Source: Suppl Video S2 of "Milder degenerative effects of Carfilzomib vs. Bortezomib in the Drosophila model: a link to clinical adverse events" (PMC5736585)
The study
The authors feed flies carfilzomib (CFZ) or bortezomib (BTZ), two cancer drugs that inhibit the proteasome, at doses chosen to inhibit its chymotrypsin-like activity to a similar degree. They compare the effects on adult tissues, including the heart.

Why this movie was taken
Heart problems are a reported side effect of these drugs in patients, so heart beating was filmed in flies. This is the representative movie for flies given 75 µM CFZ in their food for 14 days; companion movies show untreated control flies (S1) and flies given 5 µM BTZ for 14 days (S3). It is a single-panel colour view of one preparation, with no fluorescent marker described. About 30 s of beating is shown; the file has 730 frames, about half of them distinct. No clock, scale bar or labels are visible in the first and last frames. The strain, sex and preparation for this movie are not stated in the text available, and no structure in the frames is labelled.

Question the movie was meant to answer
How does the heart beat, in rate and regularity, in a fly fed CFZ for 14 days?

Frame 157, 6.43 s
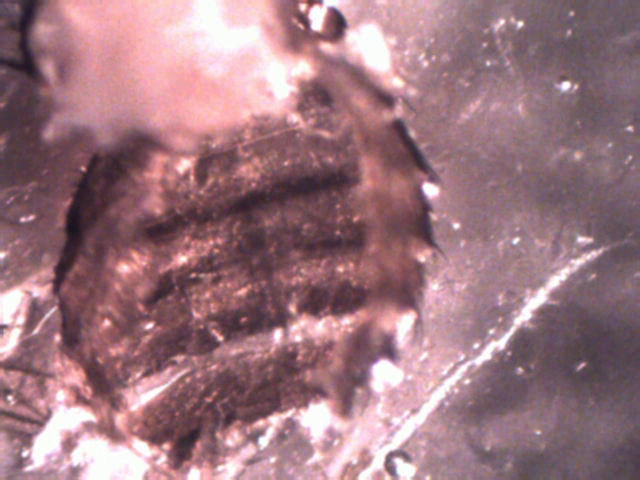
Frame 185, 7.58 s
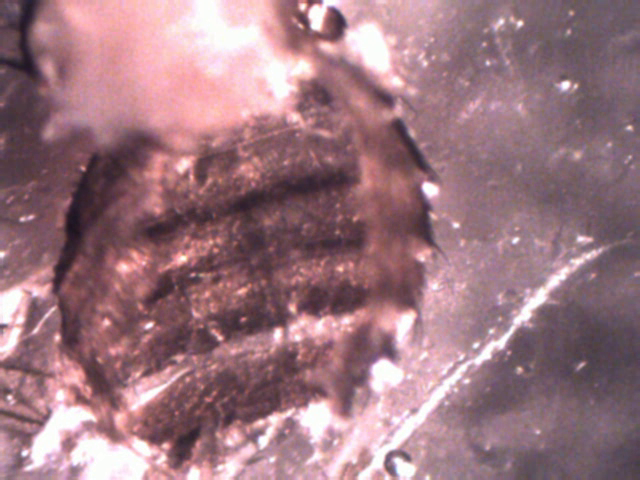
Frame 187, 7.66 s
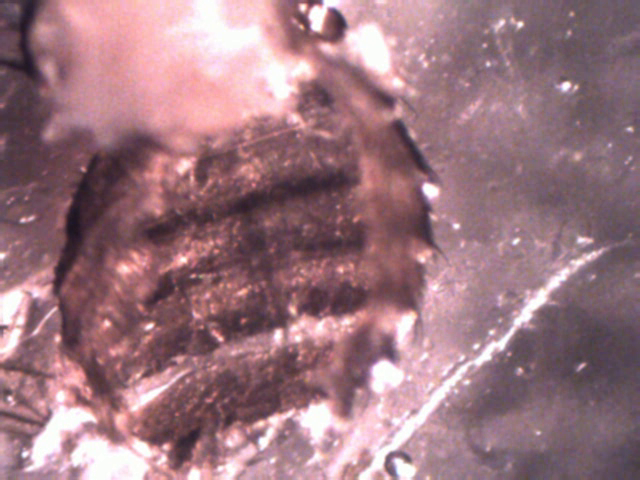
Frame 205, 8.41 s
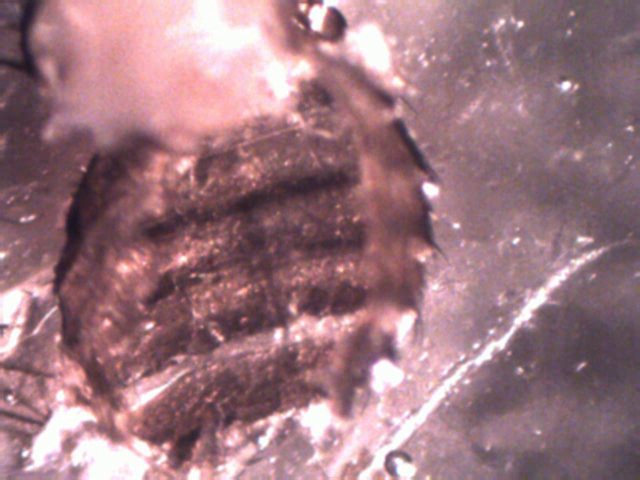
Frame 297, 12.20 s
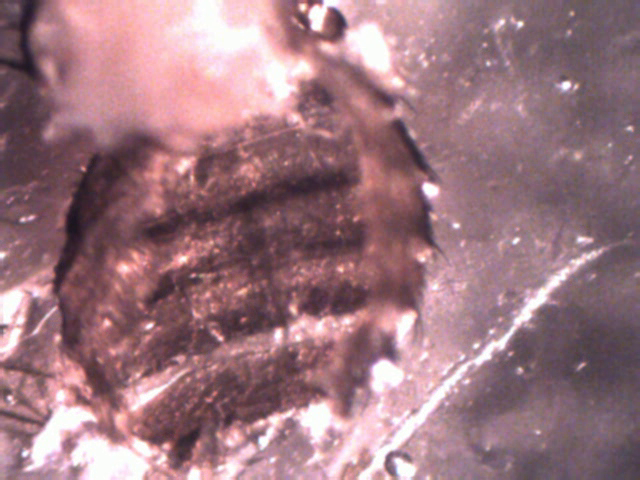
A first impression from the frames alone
A 14 s arrest held in the relaxed state, ended by a full-size beat. Seen: no full stroke in either region from about 6.1 to 20.27 s. The tube stays in its between-beat position, strokes just before the stop are not reduced, and the first full beat afterwards is full size. Known: a calcium-overload contracture would hold the tube narrowed, and energy failure usually weakens strokes first. Inference: the trigger or its spread fails while sarcomeres and calcium stores stay usable. That points to an electrical lesion, where proteasome inhibition might be expected to damage the contractile machinery. Age, dissection or bath conditions could produce the same arrest.

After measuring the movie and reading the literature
Fly heart stops 14 s, rear tightens before restart
In one fly fed carfilzomib, the visible heart stopped for 14 s and stayed relaxed for most of that time, but its rear part slowly tightened and twitched for about two seconds before beating resumed, so the pause did not end from full relaxation.

What cannot be tested comes first. The movie has no voltage, calcium or pacing, and there is one fly per condition. Neither an electrical lesion nor a causal role for carfilzomib can be shown here.

What is seen is one stop in one fly. The heart beats irregularly for 6 s, then no beat crosses the three visible regions until 20.27 s. Camera noise continues, so frames were not frozen. The control never rests longer than 0.55 s; the bortezomib heart has gaps up to about 3.6 s. The paper already reports asystole in carfilzomib flies from these videos, so the stop itself is not new.

The first reader said the tube stays relaxed until a full-size beat. Most of the pause is indeed relaxed. But from about 18 s the rear of the tube tightens to about half a stroke, with partial twitches at 19.70 and 19.95 s, while the middle and front stay flat. The rise is about twenty times the largest excursion in quiet periods, lies along the tube, and clears after the first beat. That beat is near full size in two of three regions. The strokes before the stop are undiminished in only one of three, so weakening is not excluded.

The likeliest reading is that the trigger failed and was rebuilt locally at the rear until a beat spread. Near-full beating and quick relaxation afterwards argue against contracture, and separate front-end silences show that spread can fail. In arrested larval fly hearts a slow depolarisation precedes the next action potential.

Several measurements go the other way. No ramp precedes either of two front-end restarts or any of five bortezomib contractions. The ramp's shape only partly matches a beat, and one wall feature moves farther than in any beat, so a neighbouring muscle may pull. Resting position also shifts slightly just after the stop. Published larval arrests were caused by pressure or osmotic shock, so the preparation is a real rival, although the visible jolt follows the stop and the control beats through a larger one. Mitochondrial damage in the paper keeps energy failure open. At 12 frames/s stroke heights are rough.

What is left as new is small: one posterior build-up before one restart. Calcium imaging and pacing in many blinded treated and control hearts would decide it. A posterior calcium rise without spread would support it; a flat posterior signal with moving neighbouring muscle would refute it.

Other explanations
1. Mechanical or osmotic arrest of the preparation, about 20%. For: pressure stops dissected larval hearts in diastole for about 26 s, hypo-osmotic shock gives 30-60 s pauses, both restart. Against: the jerk comes after the stop; cuticle shift at the stop is about 0.1 px; control beats through a larger jolt. Bath osmolarity untested.
2. Energy or calcium-handling failure, about 20%. For: last strokes weaker in 2 of 3 regions and before the second stop; rising posterior tone; fewer heart mitochondria (Fig 3B) and damaged muscle mitochondria (Fig S4C). Against: posterior strokes undiminished at the first stop; relaxed for 10-12 s; quick relaxation after restart.
3. Ramp only: neighbouring muscle pulling the rear tube, about 35%. For: one wall feature moves +1.3 px in y, beyond its beat range; low pattern match. Against: confined to the tube region, near-beat twitches, ends with the first beat.
4. Drift, focus or codec: excluded for the stop; unlikely for the ramp, since drift elsewhere does not reset at 20.3 s.
5. Ordinary or age-related pauses: asystoles rise with fly age. Not excluded without more controls; 0 of 1 control movie has one.

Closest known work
Nearest for the stop: PMC5736585 (source, passages opened): asystole in CFZ flies, this very video. Nearest for the pattern: PMC2932686 (passages opened): dissected larval fly hearts stop in diastole under pressure or hypo-osmotic stress and restart spontaneously; action potentials stop and a slow depolarisation leads to the next. Same: reversible relaxed arrest. Differs: larva, mechanical trigger, no proteasome drug, no posterior-only tightening in the passages read. Left as new: only the posterior tightening with non-spreading twitches before one restart, in one CFZ adult.
PMC4087024 (passages opened): asystoles rise with age and CaMKII inhibition; defined by interval, no restart pattern.
PMC5362267 (passages opened): occasional pauses at end diastole in flies; sandman loss gives fibrillatory arrest, a different state.
PMC12965717 (passages opened): posterior cardiac neurons control rhythm; no pause match.
PMC5459509, PMC4728315, PMC12136753 (opened, nothing relevant matched). PMC12392329 (search abstract only): carfilzomib impairs cardiomyocyte contractility, which goes against a purely electrical reading.

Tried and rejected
Posterior PCA mixed drift with beating, replaced by beat templates with drift terms. Row comparison with diastole gave anterior values of 0.8-2.2 because anterior resting position moves; not used for contraction. The ramp spectrum was too short for a frequency. Right-wall tracking at y 295-318 followed a drifting feature. A muscle twitch as trigger at 6.1 s: only about 0.1 px elsewhere. Ramp before other restarts: 0 of 2 anterior, 0 of 5 in S3. Short posterior gaps of 0.66 s were not usable, because sub-threshold beats lie inside them.

